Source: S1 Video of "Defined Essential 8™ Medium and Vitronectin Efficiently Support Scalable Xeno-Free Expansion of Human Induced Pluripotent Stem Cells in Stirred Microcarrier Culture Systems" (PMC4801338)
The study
The authors grow hiPS cells (Gibco line, derived from CD34+ cells of healthy donors) on vitronectin-coated polystyrene microcarriers in Essential 8 medium in 50 mL spinner flasks, then test the state of the cells and their capacity to differentiate.

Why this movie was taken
It is part of the differentiation tests. Cells were harvested from the microcarriers after spinner flask culture, plated as single cells on a Geltrex-coated plate and, at 80% confluence, put through a commercial cardiomyocyte differentiation kit. The movie relates to day 10 of differentiation. Single panel, apparently transmitted light, with no fluorescent marker; the word "Live" is printed at top right. Scale bar 100 µm. There is no clock; frame interval and playback speed are not stated, and some of the 109 frames are repeats. No structures are labelled.

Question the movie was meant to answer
After the cardiomyocyte protocol, do the cells on the plate show any behaviour typical of heart muscle cells or not, and if so, where in the field and with what timing?

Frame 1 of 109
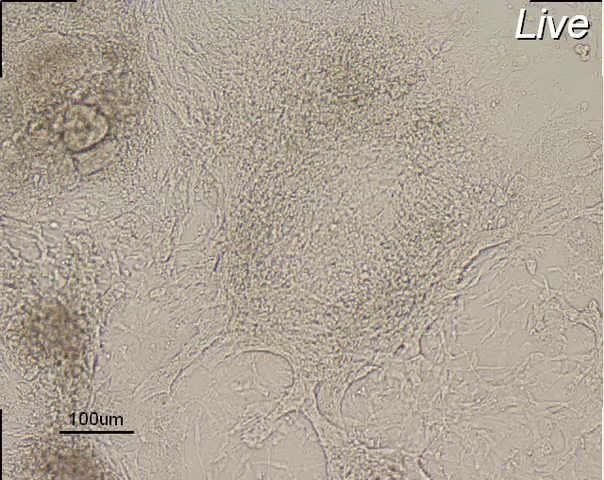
By day 10 of the cardiomyocyte protocol, this hiPS culture is no longer an even sheet; it has sorted into thick and thin tissue. Cells are piled into dense, granular mounds, darkest where the most layers scatter the transmitted light, and one mound holds a rounded, sharply bordered body about 60 µm across, perhaps a small cyst or a cell cluster. A broad, crowded plaque several hundred micrometres wide lies between the mounds and a sparse layer of flat, elongated cells, probably stromal or fibroblast-like. Taut-looking cords with smoothly curved edges run from the plaque, suggesting tissue under tension.

Such kits generally steer cells through mesoderm to cardiac progenitors, and in other hiPS cultures beating often starts around days 8 to 10. Immature cardiomyocytes depolarise spontaneously, calcium enters and releases more from stores, and sarcomeres shorten; gap junctions spread the impulse, so connected cells twitch together.

The movie tests for that behaviour: repeated, local shortening and recoil, unlike slow migration or a shift of the whole field. A single still cannot show contraction, and morphology without a marker cannot identify cardiomyocytes. The mounds and plaque are plausible candidates, and the sparse cells offer a reference for passive movement.

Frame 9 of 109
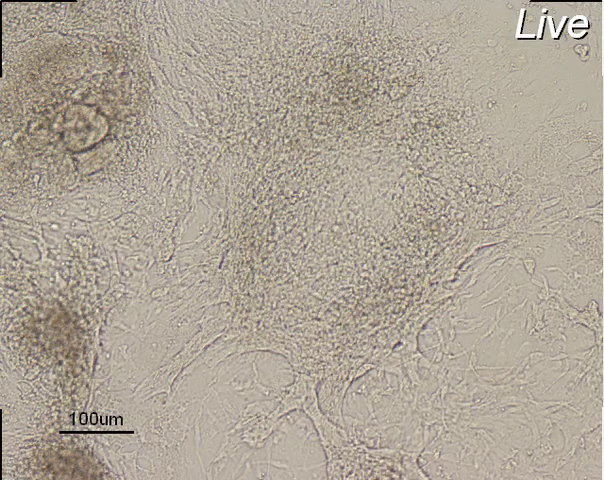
The broad plaque is probably starting to contract. It is still at first, then over the last two frame steps its margins draw inward. The left edge moves 7–8 µm toward the plaque's centre and the cord along the opposite lower margin about 6 µm the other way, while a small cell tethered beyond it is tugged only 1–2 µm. The mound with the rounded body does not move, so this is local shortening and not a shift of the whole field.

Opposite edges converging fits many coupled cells generating force together, as expected if cardiomyocytes in the plaque are depolarising, releasing calcium and sliding their actin and myosin filaments. The flat cells and cords around it may simply be tugged, acting as elastic tethers.

The dense mound below the one with the rounded body also stirs. It is still at rest when the plaque first moves, then the granular tissue above its core slides about 2 µm toward it. Neither tissue has yet recoiled, so slower non-muscle contractility remains possible.

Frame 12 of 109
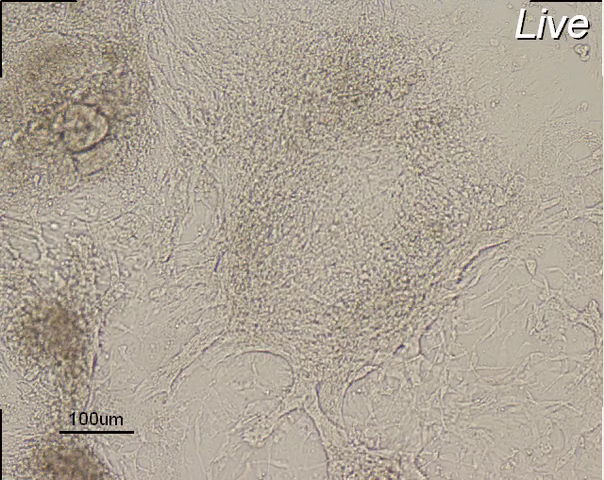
The plaque is now relaxing, supplying the recoil missing from the previous note. Its left margin slips back outward by about 7 µm, while the cord on the opposite lower margin moves about 6 µm the other way and the tethered cell beyond it 1–2 µm, so the two sides separate. The mound with the rounded body stays put, ruling out stage drift.

In hiPS cardiomyocytes the calcium pump of the sarcoplasmic reticulum is needed for the calcium cycle (PMC3069979); as calcium is cleared, myosin lets go of actin, and the stretched cords and substrate attachments probably help pull the plaque back to length.

The dense mound does the opposite. While the plaque lets go, the tissue around the mound's core draws 3–5 µm inward from above and from the side facing the plaque, and the core darkens as cells pile up; by the end it has mostly loosened. Its plaque-facing side moves away from the plaque, so it is not being dragged. This is probably a second contractile group, firing at its own moment. Rhythmic beating still needs further cycles.

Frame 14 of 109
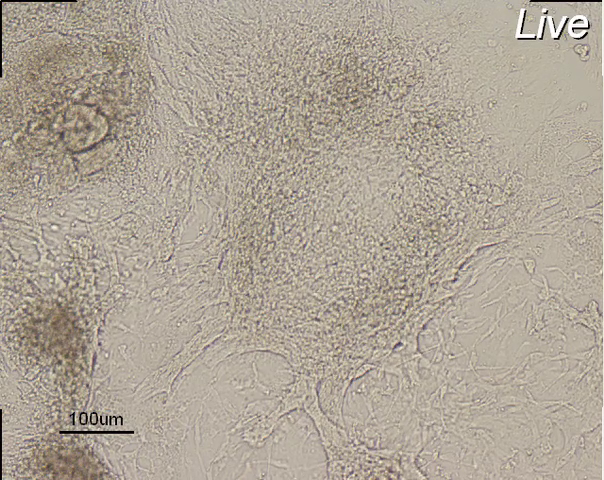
The plaque is contracting a second time, the repeat that one twitch could not provide. Its left margin moves 6–7 µm inward, while the cord on the opposite flank shifts 5–6 µm the other way and tugs the tethered cell 1–2 µm. Most of this happens in the first frame step and is then held, so shortening is abrupt. The mound with the rounded body again stays still.

A recurring twitch in the same tissue, with opposite sides converging together, makes spontaneously active, electrically coupled cardiomyocytes the best explanation. Pacemaker-like depolarisation probably triggers each calcium rise, and gap junctions recruit neighbours within the frame spacing. The granular tissue along the left flank crowds together and darkens, as expected if shortening cells bunch up.

The dense mound draws in again too, by up to about 5 µm around its core, this time together with the plaque. It contracted during the plaque's last relaxation and now during its next shortening, so the two do not keep a fixed alternation.

Slow non-muscle contractility now looks unlikely, but regularity needs more cycles, and a rate cannot be calculated without a frame interval.

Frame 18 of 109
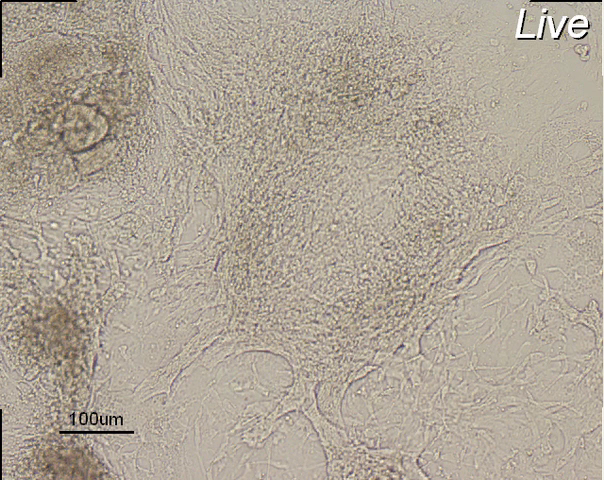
The plaque is relaxing again, completing a second cycle. It first finishes shortening, then its left margin slips outward by 6–7 µm, cancelling the inward pull, while the cord on the opposite flank moves 5–6 µm the other way. The tissue near the pale interior moves least, within a micrometre or two, so the plaque lengthens around a nearly still midpoint. The mound with the rounded body does not move.

The release would follow as cardiomyocytes clear calcium and myosin detaches. An intermediate length is caught on the way out, but each twitch spans so few images that the speed of release cannot be compared with that of shortening.

The dense mound completes a twitch inside this interval. It is relaxed when the plaque is fully shortened, draws in by up to 5 µm and darkens as the plaque lets go, and is loose again by the end. This is its third twitch, against two of the plaque, so it is probably firing more often. Two complete plaque twitches make beating the strongest reading; steady rhythm remains to be shown.

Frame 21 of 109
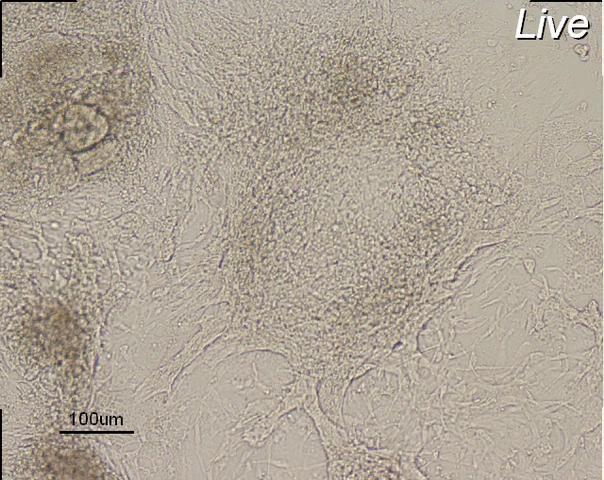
The plaque fires a third contraction after a short rest. Its left margin stays almost in place for two frame steps, then jumps about 8 µm inward in the last one. The opposite flank has already begun: its cord has moved nearly 2 µm inward while the left margin is still close to rest. The mound with the rounded body hardly moves.

A quiet phase followed by an abrupt twitch is what spontaneously active cardiomyocytes would produce: the membrane probably drifts slowly toward threshold, then an action potential and calcium release switch on shortening across the coupled tissue. The earlier start on the opposite flank could mean that the impulse enters there, or that the left flank must first take up slack.

The dense mound is fully drawn in and dark while the plaque is only starting, and has relaxed completely by the time the plaque is shortest. It again twitches between plaque peaks as well as at plaque onset, roughly twice for each plaque beat. One possibility is a faster pacemaking group of which the plaque follows only some impulses, but this is a guess.

The last two plaque onsets are about seven frames apart; a rate needs the frame interval.

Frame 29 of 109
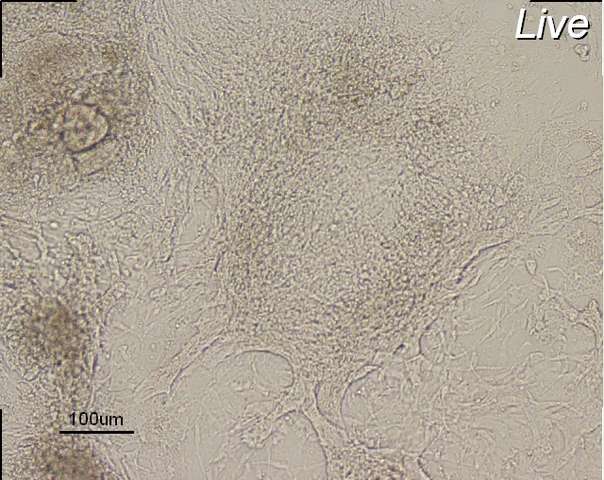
The plaque partly relaxes from its third contraction, shortens again in a fourth, and only then returns to rest. Its left margin slips back about 3 µm, is drawn in again by about 2 µm to nearly its shortest position, and then moves out about 7 µm. The view freezes for two frames during the partial relaxation, so a fuller release may have been missed; either way a new activation came before the interval ended. The mound with the rounded body stays still.

Re-shortening after release means the coupled cells fired again; a single prolonged action potential plateau would hold the tissue without a dip. Probably the cells had recovered enough sodium and calcium channels to be excited soon after the last beat.

The dense mound draws in about two-thirds of the way as the plaque lets go, then relaxes completely while the plaque is still shortened, and both end at rest. The granular band on the left flank becomes finer and more streaked as the plaque lengthens, and the lower cord regains a dark, sharp edge, probably as bunched cells spread. Four contractions make repeated beating hard to doubt, though cardiac identity still rests on behaviour alone.

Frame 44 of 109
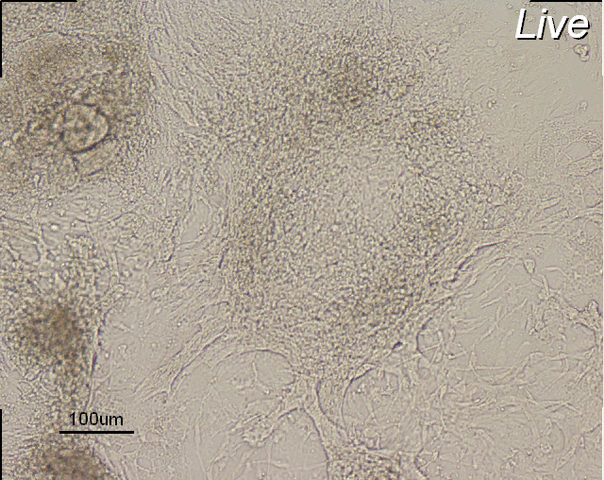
The plaque rests through nearly the whole interval and then contracts a fifth time. Its left margin stays within half a micrometre of its relaxed position until the last frame step, then jumps about 7 µm inward, while the cord on the opposite flank is drawn about 7 µm the other way and the tethered cell beyond it nearly 2 µm. The rounded body in the neighbouring mound stays put.

A long quiet phase broken by a twitch of familiar size fits all-or-none excitation: the coupled cells probably wait for slow pacemaker depolarisation to reach threshold, then release calcium and shorten together. Passive tension in the cords alone would not produce this timing.

The dense mound is silent for the same stretch and fires in the same frame step, drawing in about 4 µm around its darkening core. Two tissues stopping and restarting together suggests that they are electrically linked or share a pacemaker, even though they do not beat one for one.

The pause is real. Repeats fall about once in three frames here, and even counted in distinct images the wait is about twice the earlier spacing. Irregular pacemaking could explain it; beat-to-beat variability is known in hiPS cardiomyocytes (PMC6773847).

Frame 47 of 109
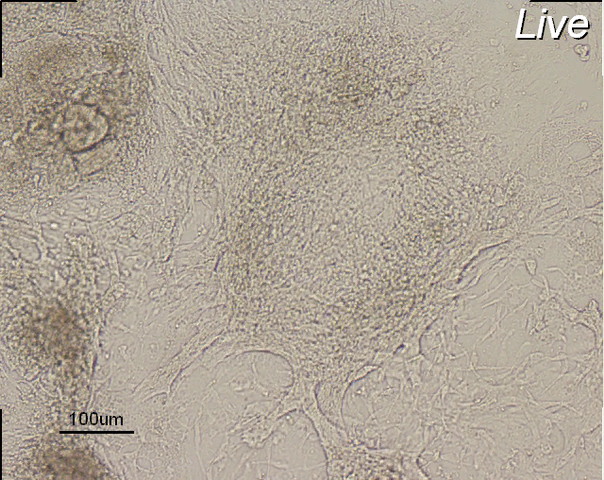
The plaque relaxes from its fifth contraction, completing another cycle. The shortened state is held for the first two frames, one of them a repeat, then the left margin slips about 7 µm outward while the cord on the opposite flank moves about 6 µm the other way and the tethered cell 1–2 µm. The rounded body in the neighbouring mound does not move, so the lengthening is again local.

The brief hold and release would follow if repolarisation ends calcium entry, the sarcoplasmic reticulum pump and the sodium–calcium exchanger clear the cytosol, and myosin lets go while stretched cords pull the tissue back. The granular band on the left flank turns finer and more streaked once more, as expected when bunched cells spread.

The dense mound lets go earlier than the plaque. It has lost more than half of its shortening while the plaque is still held, and keeps only a small part at the end. A shorter twitch in the mound could reflect a briefer action potential or a more lightly loaded tissue. The plaque's recovered length after a longer pause shows a reversible twitch rather than lasting contracture.

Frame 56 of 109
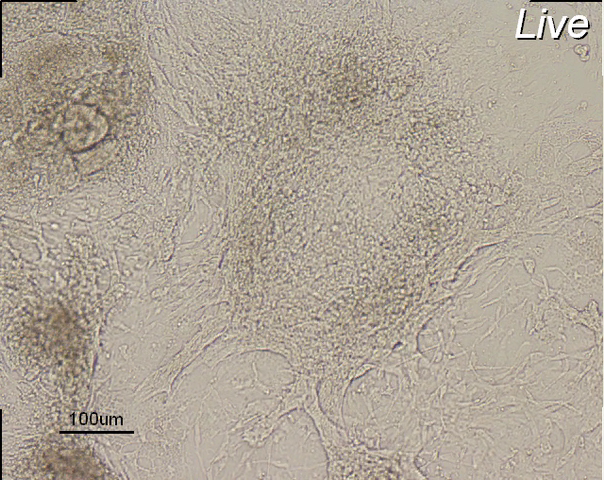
The plaque now fires two contractions with a full relaxation between them, the sixth and seventh seen so far. From its relaxed length, the left margin moves 7–8 µm inward, stays shortened briefly, slips back, rests, and then jumps inward again in the last step. At the start of the sixth beat the opposite flank is about a third of the way in while the left margin has barely moved, so that side again goes first. The rounded body in the neighbouring mound stays still.

The last three beats are about six frames apart, so after its long pause the tissue has entered a more regular run. Probably the coupled cardiomyocytes clear calcium, drift back to threshold and fire again through pacemaker-like currents. Similar shortening each time suggests that much the same cell population is recruited and recovers between beats.

The dense mound keeps moving through this run, drawing in as the plaque starts its sixth beat and again as the plaque relaxes from it, but only about half to two-thirds as far as in its strongest twitches. Its twitches may be weaker here, or may fall between frames. Bursts separated by pauses could reflect immature pacemaking, although the true rate stays unknown.

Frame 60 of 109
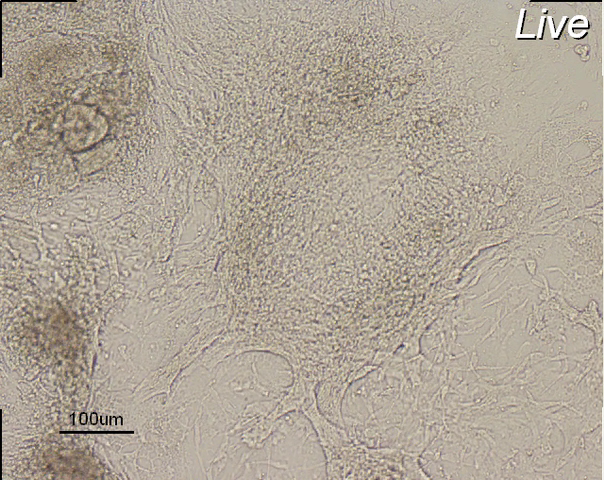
The plaque holds its seventh contraction and then relaxes, completing another cycle. Its left margin stays within about a micrometre of the shortened position through most of the interval, then slips about 7 µm outward in the last step. The tethered cell beyond the opposite flank moves 1–2 µm away from the plaque, while the rounded body in the neighbouring mound stays still.

This sequence would follow if sustained calcium entry keeps myosin cycling until repolarisation lets calcium be cleared, after which stretched cords and the cells' own elasticity restore length. The left margin is almost fully back while the opposite flank keeps about a sixth of its shortening, so the flank that starts first is also the last to let go. Its cells may stay active longer, or the tissue there may recoil more slowly.

The dense mound relaxes while the plaque is held and then draws in again by nearly half its usual amount, still shortened as the plaque lets go. A second twitch within one plaque hold supports the idea that the mound fires more often. Most of the plaque's release fits within a single frame step, much like its onset, so the two speeds cannot be told apart.

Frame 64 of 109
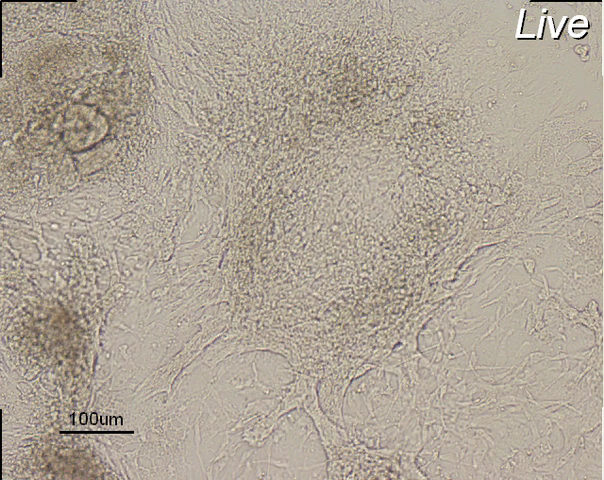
The plaque fires an eighth contraction after a short rest. It is still at its relaxed length for the first frame steps; the left margin then begins to creep inward and ends about 7 µm toward the plaque's centre, while the tethered cell beyond the opposite flank is drawn back 1–2 µm. The rounded body in the neighbouring mound stays put.

This shortening is caught partway. The opposite flank has covered about half of its movement while the left margin has covered only a quarter. An impulse arriving first on that side would do this, and so would a slacker left flank that takes up the pull late; one intermediate image cannot separate them. Finite filament sliding as calcium rises would produce such an intermediate length.

The dense mound is fully drawn in, by up to 5 µm with a dark core, at that same partial moment, and has mostly relaxed when the plaque is shortest. Its strongest shortening thus again coincides with plaque onset, as if one impulse fired both and the mound's twitch were simply briefer.

The onset comes about seven frames after the seventh, so the coupled cells, most likely cardiomyocytes, are continuing their more regular run.

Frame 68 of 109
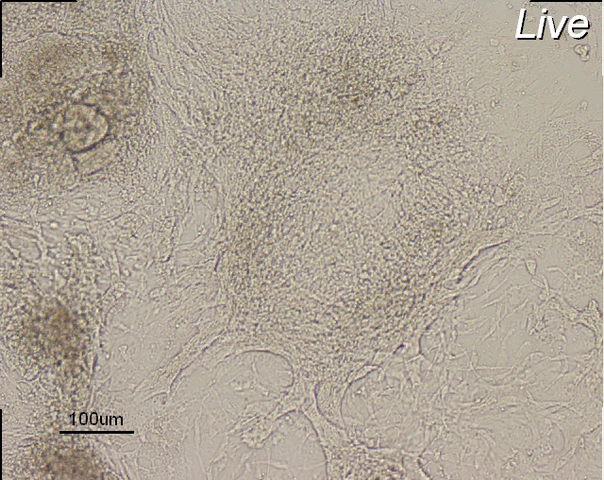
The plaque holds its eighth contraction for about two frame steps and then relaxes, completing another cycle. Its left margin stays near the shortened position, slips most of the way back in a single step and settles slightly further in the last, 7–8 µm outward in all. The tethered cell beyond the opposite flank moves 1–2 µm away, while the rounded body in the neighbouring mound stays put.

The granular band beside the interior loosens into finer streaks during that same main step, so cells within the tissue and its edges let go nearly together. Coupled cardiomyocytes would probably do this as they repolarise and clear calcium, with the stretched cords aiding recoil. The small final settling may be elastic tissue catching up, or the last calcium being removed.

The dense mound is already fully relaxed while the plaque is held, and this time it does not twitch again as the plaque lets go. In earlier cycles it often did. The mound's extra beats have therefore stopped before the plaque has finished its last contraction. The margin returns close to its earlier resting place, so the eighth twitch leaves no obvious residual shortening.

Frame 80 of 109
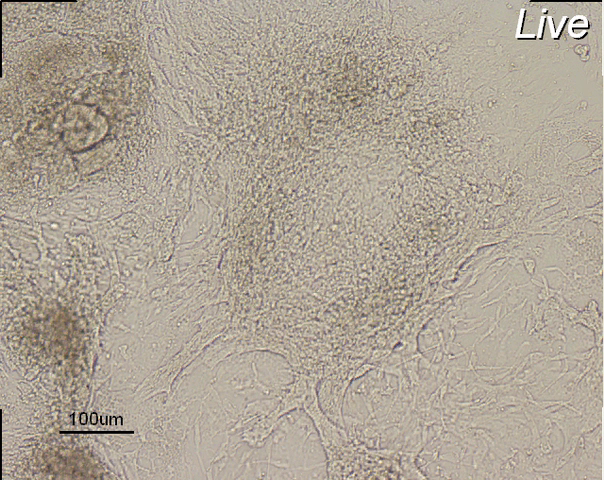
The plaque rests for most of this interval and then fires a ninth contraction. Its left margin holds its relaxed position until the last frame step, then moves about 6 µm inward, while the tethered cell beyond the opposite flank is pulled 1–2 µm toward the plaque; the rounded body in the neighbouring mound stays put.

The wait since the eighth onset is about 17 frames, so the more regular run lasted only four beats. Repeats fall about every third frame here as they did within the run, so they do not make this gap. With the earlier long pause, this suggests bursts separated by quiet spells. Immature pacemaking could do this: sodium loaded during a run stimulates the sodium–potassium pump, which may hyperpolarise the cells and delay threshold. That is a guess.

The dense mound falls silent for the same stretch and is again in motion, about a third of the way in, when the plaque fires. A second shared pause strengthens the case that the two are linked or driven by a common pacemaker. The twitch size is nearly unchanged after the rest, so the pause does not seem to reflect failing contractile machinery.

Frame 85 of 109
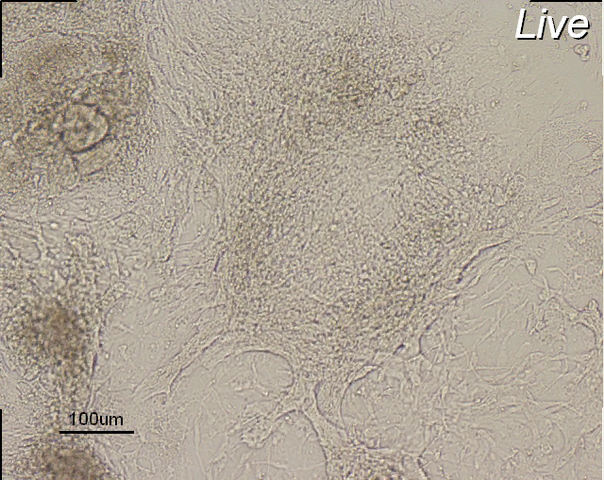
The plaque holds its ninth contraction and then relaxes, completing the cycle that followed the long pause. Its left margin stays shortened, drawing in slightly further, then makes most of its return in one step, ending about 6 µm outward. The opposite flank lags again: it is only halfway out when the left margin is nearly home. The tethered cell moves 1–2 µm away, while the rounded body in the neighbouring mound does not move.

Calcium has probably been cleared and myosin has let go, leaving the stretched cords and the cells' own elasticity to restore length. The hold, quick release and reach resemble those of earlier beats, so the pause seems to have affected when the cells fired more than how they contract and recover.

The dense mound twitches strongly during this release. As the plaque lets go, the mound's surroundings converge on its core by up to 5 µm and the core darkens, then loosens as the plaque reaches rest. The return of this out-of-step beat shows that the mound generates its own force. Since volume is nearly conserved, cells drawn together should thicken and scatter more light, which fits the darker core.

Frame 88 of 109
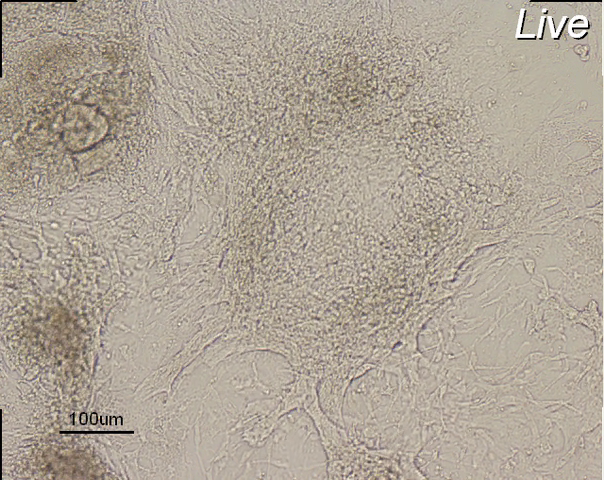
The plaque fires a tenth contraction soon after relaxing from the ninth. Its left margin starts inward in the first step and ends 7–8 µm closer to the centre, while the tethered cell beyond the opposite flank is drawn 1–2 µm toward the plaque; the rounded body in the neighbouring mound stays put.

This onset comes only about six frames after the ninth, so the tissue has returned to the short spacing seen before its long pause. That strengthens the idea of bursts separated by rests: the coupled cardiomyocytes probably recover excitability and reach threshold quickly within a run.

The shortening is again caught partway, with the opposite flank more than halfway in and the left margin only a third. As in the eighth beat, that flank leads, so the order is repeatable and not an accident of one image, though an impulse crossing the tissue and a slack left flank both remain possible.

The dense mound is fully drawn in at this partial moment, only three frames after its previous twitch, and completely relaxed when the plaque is shortest. Two separate mound twitches therefore fit into one plaque cycle. The plaque may be following only every second impulse because its cells recover more slowly, which is a guess.

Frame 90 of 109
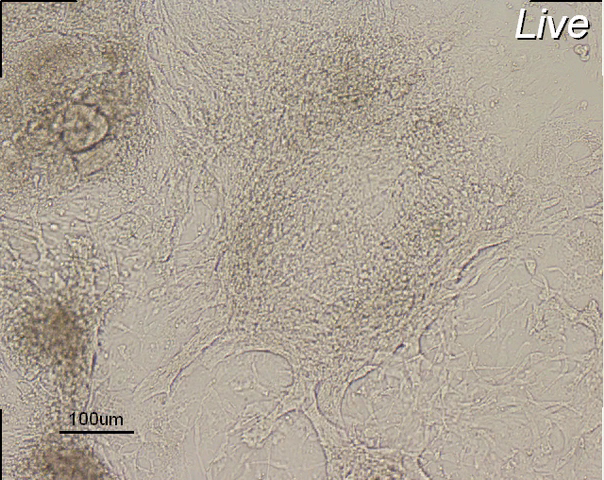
The plaque relaxes from its tenth contraction, completing another cycle. It stays mostly shortened through the first frame step, then its left margin slips 6–7 µm outward in the second, while the tethered cell beyond the opposite flank moves 1–2 µm away. The rounded body in the neighbouring mound does not move.

The coupled cells, probably cardiomyocytes, seem to repolarise, clear calcium and let myosin detach, so that the stretched surroundings can pull the tissue back. Both flanks release largely within one frame step, which fits shared electrical control better than separate cells letting go at random. The opposite flank still keeps about a quarter of its shortening when the left margin is nearly home, the same lag as in the previous release.

The dense mound has drawn in again, to about three-quarters of its full reach, and holds this while the plaque lets go. Once more its beat falls in the plaque's relaxation, so the two-to-one pattern continues. The granular band on the plaque's left flank loosens as the tissue lengthens, and recovery soon after the ninth beat shows that short spacing leaves little residual shortening.

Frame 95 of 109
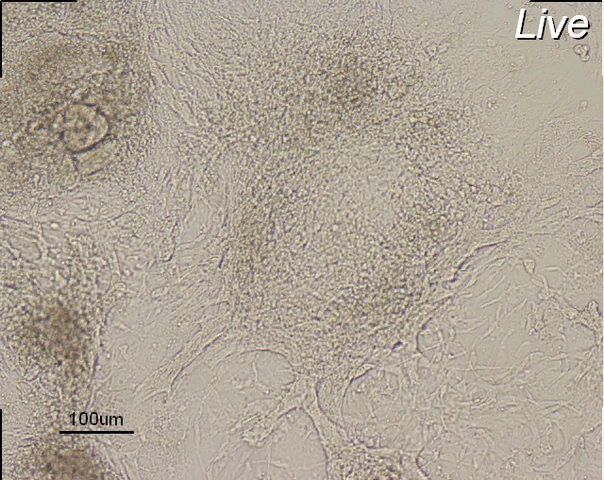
The plaque fires an eleventh contraction after a short rest. Its left margin finishes relaxing, then moves inward in two stages, about 2 µm and then 7–8 µm in all, while the tethered cell beyond the opposite flank is drawn 1–2 µm toward the plaque. The rounded body in the neighbouring mound stays put.

This onset comes about seven frames after the tenth, so beats nine to eleven form a second run at short spacing, supporting bursts separated by rests. The coupled cardiomyocytes probably recover their sodium and calcium channels, drift back to threshold and fire together.

The cord on the opposite flank is already well on its way in while the left margin is only partway, the same order as in the eighth and tenth beats. Its edge loses its sharp, dark outline as the flank beside it shortens, perhaps because the cord thickens or tilts; whether it contracts itself is unknown.

The dense mound relaxes together with the plaque, is fully drawn in again when the plaque is just starting, and has let go when the plaque is shortest. Its timing relative to plaque onset is now the same as in the two other beats caught partway.

